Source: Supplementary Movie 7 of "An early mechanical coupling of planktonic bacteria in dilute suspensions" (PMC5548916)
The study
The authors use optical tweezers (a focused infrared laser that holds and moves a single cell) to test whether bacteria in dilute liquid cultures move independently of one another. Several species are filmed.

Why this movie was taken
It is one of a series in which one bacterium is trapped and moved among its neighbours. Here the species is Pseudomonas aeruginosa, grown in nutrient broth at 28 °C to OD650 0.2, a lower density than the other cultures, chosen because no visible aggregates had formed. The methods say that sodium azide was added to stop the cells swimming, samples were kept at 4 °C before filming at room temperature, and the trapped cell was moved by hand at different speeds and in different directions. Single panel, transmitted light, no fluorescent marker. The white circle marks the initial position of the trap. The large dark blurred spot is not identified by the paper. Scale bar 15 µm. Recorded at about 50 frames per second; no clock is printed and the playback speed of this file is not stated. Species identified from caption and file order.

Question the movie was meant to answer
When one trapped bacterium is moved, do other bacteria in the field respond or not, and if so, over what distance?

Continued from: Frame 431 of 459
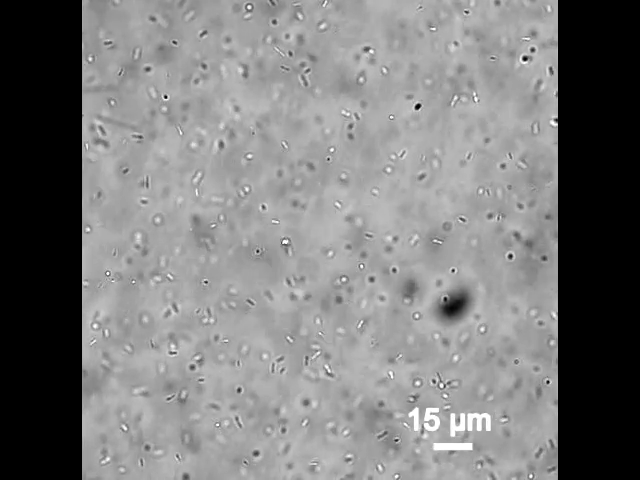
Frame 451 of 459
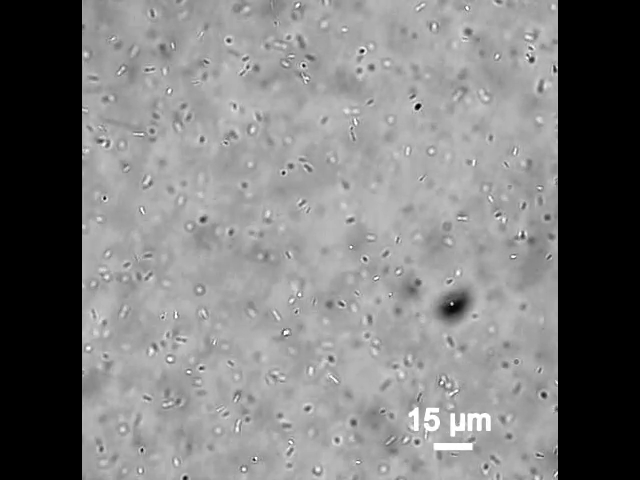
The trapped body keeps its fast beat along the perpendicular line, and the surrounding cells reverse with every stroke. It climbs about 11 µm, then makes three full crossings of about 47 µm, toward the lower field, back and out again. Cells 6–15 µm to the side shift 3–4 µm with each crossing, a few of them over 5 µm. Cells 15–25 µm away follow by 2–3 µm, those 25–35 µm away by about 2 µm, those 35–50 µm away by 1.2–1.6 µm and those 50–70 µm away by about 1 µm.

The blurred tail seen as the last stroke ended was not a captured cell: the trap leaves it behind, and it then shifts only a few micrometres as a free rod while the trap passes, probably at a slightly different depth.

Prompt, fading reversal resembles viscous flow. Near the path the shifts match my estimate of 3–4 µm for two joined cells, and farther out they are slightly above it. That leaves a soft secreted matrix possible but unproven.

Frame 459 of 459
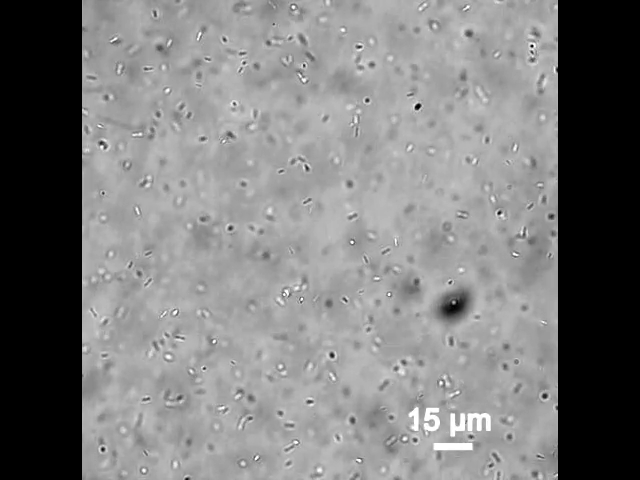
The trapped body turns back, makes one fast stroke of about 16 µm up its perpendicular line, then halts, and nearby cells follow it and stop too. A rod 3–4 µm beside the path moves about 5 µm with the stroke, and two cells just beyond the stopping point move 3–5 µm. Most cells 6–35 µm away move only about 1 µm, because the stroke is short. The body ends beside these free cells without gathering them: they were already there, and none is towed.

After the halt, cells within 15 µm typically stay within about 0.2 µm and do not spring back, as viscous flow predicts. The hold is brief and its real duration unknown, so slow relaxation of a soft matrix could be missed.

Overall, *Pseudomonas* cells here do respond to a moving neighbour. Single cells visibly follow to about 30–40 µm, and the average over many cells still follows, by about half a micrometre, beyond 60 µm. Flow probably causes most of this. Secreted links could add to the larger shifts, but comparing washed cells or a dragged bead would be needed to show them.

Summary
*Pseudomonas* cells hang in broth as separate rods, with a few pairs and loose groups. Azide blocks the respiration that powers the flagellar motor, and no cell makes a swimming run, so the cells only jitter and creep unless something moves them. Times are frame numbers: at 50 per second the file would last about 9 s, but playback speed is unknown.

The opening repeats a still image. From 46 to 118 the trapped cell sweeps one line in 47 µm strokes, one full cycle every 12 frames. It is let go, and from 119 to 127 nothing is dragged. From 128 to about 219 what is probably a new cell sweeps the same line more slowly, 30 frames per cycle, then fast again to 268. There the trap drops it, catches another and works along a perpendicular line: fast to 303, slow from 305 to 381, fast again with a fresh cell from 385 to 453, then a halt. The trapped body is sometimes one compact cell and sometimes two-part. Throughout, untrapped cells follow each stroke in the direction of the drag and reverse with it, while dirt fixed in the optics stays still.

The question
Yes, other bacteria respond, and the response fades gradually with distance rather than stopping at an edge. With a fast-driven, mostly compact body, cells 5–15 µm from the path typically shift 2–3 µm per 47 µm stroke, those at 20–30 µm 1.3–2 µm, those at 40–50 µm about 1 µm, and those at 75–95 µm 0.4–0.5 µm. With a two-part body on slow strokes the shifts are about half as large again, or more. Single cells can be trusted to about 30–40 µm; farther out, only averages over many cells show it.

The movie answers clearly whether cells respond and over what distance in the imaged plane; depth is unmeasured. The best evidence is the repeated in-step reversal from 46 onward, the turn of the response when the drag turns at 269, and the stillness when nothing is dragged. Why cells respond is not settled: invisible links are not demonstrated, and flow is not excluded as the whole cause.

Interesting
First, the response looks largely hydrodynamic. In the fast strokes it has no measurable lag, to within about a tenth of a frame close to the path. On the first line it is nearly the same for slow and fast strokes, and it weakens with distance roughly as flow from a dragged body should. Its size is about 0.9–1.6 times what I estimate for one upright rod, and larger when the body is visibly two-part. Confidence is moderate, because cell size, depth and the distance to the chamber walls are unmeasured. A soft secreted polysaccharide or DNA matrix could add the excess. Dragging a cell-sized bead, washing the cells, or adding DNase or polysaccharide-degrading enzymes would test it.

Second, neither a dropped body nor its neighbours spring back when the trap lets go near 119, 304 and 382, or at the final halt. Close cells creep back by about half a micrometre at most. Any links must be weak, slipping, slow to relax or absent, but the pauses are short. Azide may itself matter: it disperses *P. aeruginosa* biofilms, and dispersal by respiratory inhibition depends on the protease regulator LapG, pointing to matrix breakdown (PMC10617509). Longer holds, and immobilising cells without azide, would test this.

Third, the trap repeatedly gathers and sheds cells, near 97, 236, 308 and 394. Two-part bodies are therefore more likely a product of the laser than of existing adhesion, although brief sticking is possible. The loose group of rods sways no more than cells equally far away, so it is not pulled as a unit. Releasing the trap and staining for DNA and polysaccharide would help, as would mutants lacking pili or matrix.

